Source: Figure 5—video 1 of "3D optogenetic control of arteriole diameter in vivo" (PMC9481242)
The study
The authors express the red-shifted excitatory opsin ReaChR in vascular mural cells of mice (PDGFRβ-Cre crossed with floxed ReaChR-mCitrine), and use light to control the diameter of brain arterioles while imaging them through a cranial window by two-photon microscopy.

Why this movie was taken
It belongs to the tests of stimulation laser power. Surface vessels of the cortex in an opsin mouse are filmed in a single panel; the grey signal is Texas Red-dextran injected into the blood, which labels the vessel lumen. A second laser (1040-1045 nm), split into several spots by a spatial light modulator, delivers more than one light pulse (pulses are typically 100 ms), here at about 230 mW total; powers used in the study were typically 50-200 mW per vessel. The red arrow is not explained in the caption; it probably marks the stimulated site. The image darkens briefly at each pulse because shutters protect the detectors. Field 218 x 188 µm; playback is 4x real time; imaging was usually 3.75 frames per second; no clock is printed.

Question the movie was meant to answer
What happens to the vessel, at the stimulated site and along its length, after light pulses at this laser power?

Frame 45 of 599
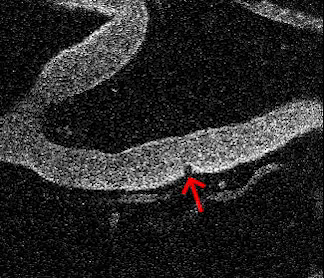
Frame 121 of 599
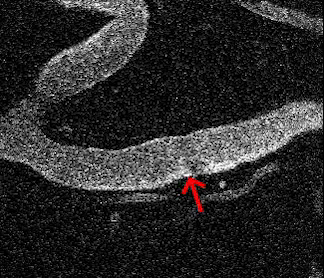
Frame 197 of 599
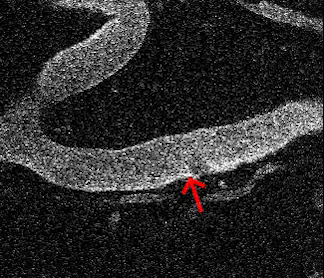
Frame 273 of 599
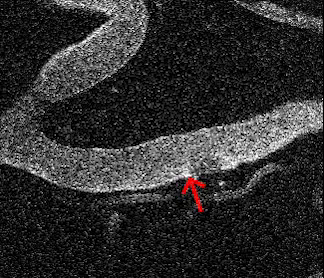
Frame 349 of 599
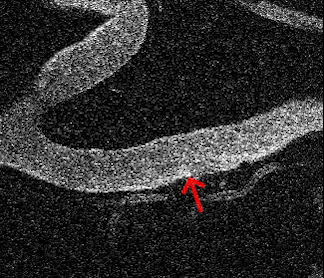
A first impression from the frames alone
Delayed, slowly lengthening dye-poor patch at a wall that first looked healed. Seen: the sharp cleft of the first pulse is gone by frame 52. A different dye-poor patch then appears at the same wall (clear by frames 103-137). It lengthens only away from the bend to about 20 µm, then thins and partly refills by frames 349-391, with no visible dye leak. Established knowledge: adherent platelets and blood cells exclude dextran, and laser-injury plugs can extend downstream and shed. Inference: the pulse injured or activated endothelium without opening the barrier to large dextran, and a loose platelet layer grew and was eroded. Endothelial swelling or a slow-flow wake is also possible. A silent prothrombotic state would matter for optogenetic work, because diameter traces alone would miss it.

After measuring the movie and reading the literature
Probable small clot on a laser-burnt brain arteriole
In one brain arteriole, at one of its two lit walls, a single over-strong light pulse was followed within seconds by a dye-free lump, probably a small blood clot, that grew along the vessel for half a minute and partly wore away, with a bright line suggesting that plasma had entered the wall beneath it.

This is one event in one vessel, and nothing in it is labelled except plasma; no test here can show platelets or flow. Within those limits the observation holds.

An arteriole of an opsin mouse receives two pulses of about 230 mW, 47 s apart. Almost every frame is stored twice, leaving about 175 real images in the interval. The first pulse leaves a dark cleft that is gone in about 2 s. The segment narrows by 5-7% and recovers by 6-8 s. Meanwhile a dye-poor body appears in the lumen at the burn. With the outer 2.7 µm of lumen removed, so that constriction cannot count, it is 9 µm² at 4 s, 24 at 6 s, 85 at 33 s and 50 at 44 s. Three unstimulated wall stretches reach at most 14 µm², and the opposite wall, also under a stimulation spot, at most 3. So 1 of 2 irradiated walls responded. The body is drawn out only away from the bend, up to 26 µm from the arrow, leaves the burn after 20 s, and its tip then retreats without a clear shedding step.

A non-occlusive thrombus deformed and eroded by flow is the best reading, at about 78%. Laser-made clots in cortical arterioles have been recognised by the same three signs: a non-fluorescent mass, a bright wall and dilatation (PMC9198651). The main rival is lifted endothelium or material inside the wall.

One part of the first interpretation fails. Plasma probably did enter the wall: just outside the wall line, brightness at the arrow rises by 32 grey levels at 8-10 s, against at most 12 elsewhere, and by 95 against 29 at 16-24 s. Later the contrast with other sites weakens. Free leakage into tissue waits for the second pulse.

The other movies give no repeat after a first pulse: 0 of 5. Of the two at damaging power, both opsin-free, one shows only constriction and one shows dye-filled blebs at 2 of 2 burnt walls. After that vessel's second, leaking pulse, dye-poor bodies form at both walls, but behind an inward-pushed lumen edge, so they may be inside the wall. Three movies at ~200 mW show none. Dye-poor injury bodies thus do not need the opsin; whether the luminal patch does is untested.

The authors report that the first pulse visibly damages the wall, but no text or figure examined shows the patch. Their supplement shows a control vessel unaffected at 330 mW, so injury depends on more than power. What remains new is a short record of a familiar response in an optogenetic setting: in this vessel, diameter had recovered while the injury was still evolving.

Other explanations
1. Lifted or swollen endothelium, or a clot or fluid inside the wall (about 15%). For: dye beneath it; blebs at 2 of 2 walls in video 3 and bodies behind the lumen edge after its second pulse. Against: in the main movie it spreads up to 26 µm, its trailing edge leaves the burn, and its texture changes.
2. Slow-flow wake or packed red cells without a clot (about 4%). For: flow was not measured. Against: it starts at the wall with nothing upstream, and the zone behind it is brighter. Red cells trapped in a clot remain possible.
3. Wall constriction or infolding (1%). Against: the patch survives removal of the outer 2.7 µm and grows after diameter recovers.
4. Drift, focus, codec or shutter artefact (1%). Against: drift 0.25 px or less; other wall stretches stay low. A local tilt of the wall cannot be fully excluded in one plane.
5. Gas bubble or bleached dye left by the pulse (1%). The instant cleft may be that; the later growth is not.

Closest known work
PMC9198651 (opened, methods passages): nearest. Two-photon laser injury of mouse cortical arterioles, 70 kDa Texas Red-dextran; thrombosis recognised by a non-fluorescent mass, bright wall fluorescence and dilatation. Differs: deliberate, repeated pulses at 920 nm, full occlusion for ~6 min.
PMC10771506 (opened, passages): labelled platelet plug after laser injury in cremaster arterioles; growth, deformation and embolization under flow. Differs: other bed, labelled platelets, perforating injury.
PMC3197572 (opened, passages): femtosecond rupture of cortical penetrating arterioles; clotting limits bleeding and the vessel keeps flowing. Differs: full rupture, dark core outside the vessel.
PMC6319729 (opened, passages): the same rupture model with aspirin.
PMC9481242 (source): reports wall damage, not the patch.
Left as new: only a seconds-scale record of a small, unlabelled, partly reversing patch after one optogenetic stimulation pulse, in one vessel.

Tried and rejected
- Search for abrupt shedding: no clear step.
- Dark-area detector on the other movies without removing the wall edge: it fires at constricted walls in video 2, video 3 and paper video 4, so images and contours were used instead.
- Wall infolding and constriction: rejected with the outer 2.7 µm removed and three thresholds.
- An earlier start of the rim, 4.5 s, taken from a small box: not upheld by the whole-wall scan, which separates the arrow clearly only from about 8 s, with a first small rise at 6-7 s.
- Paper searches for clots during optogenetic vessel stimulation: none found.
- Flow direction: not measurable at this frame rate.

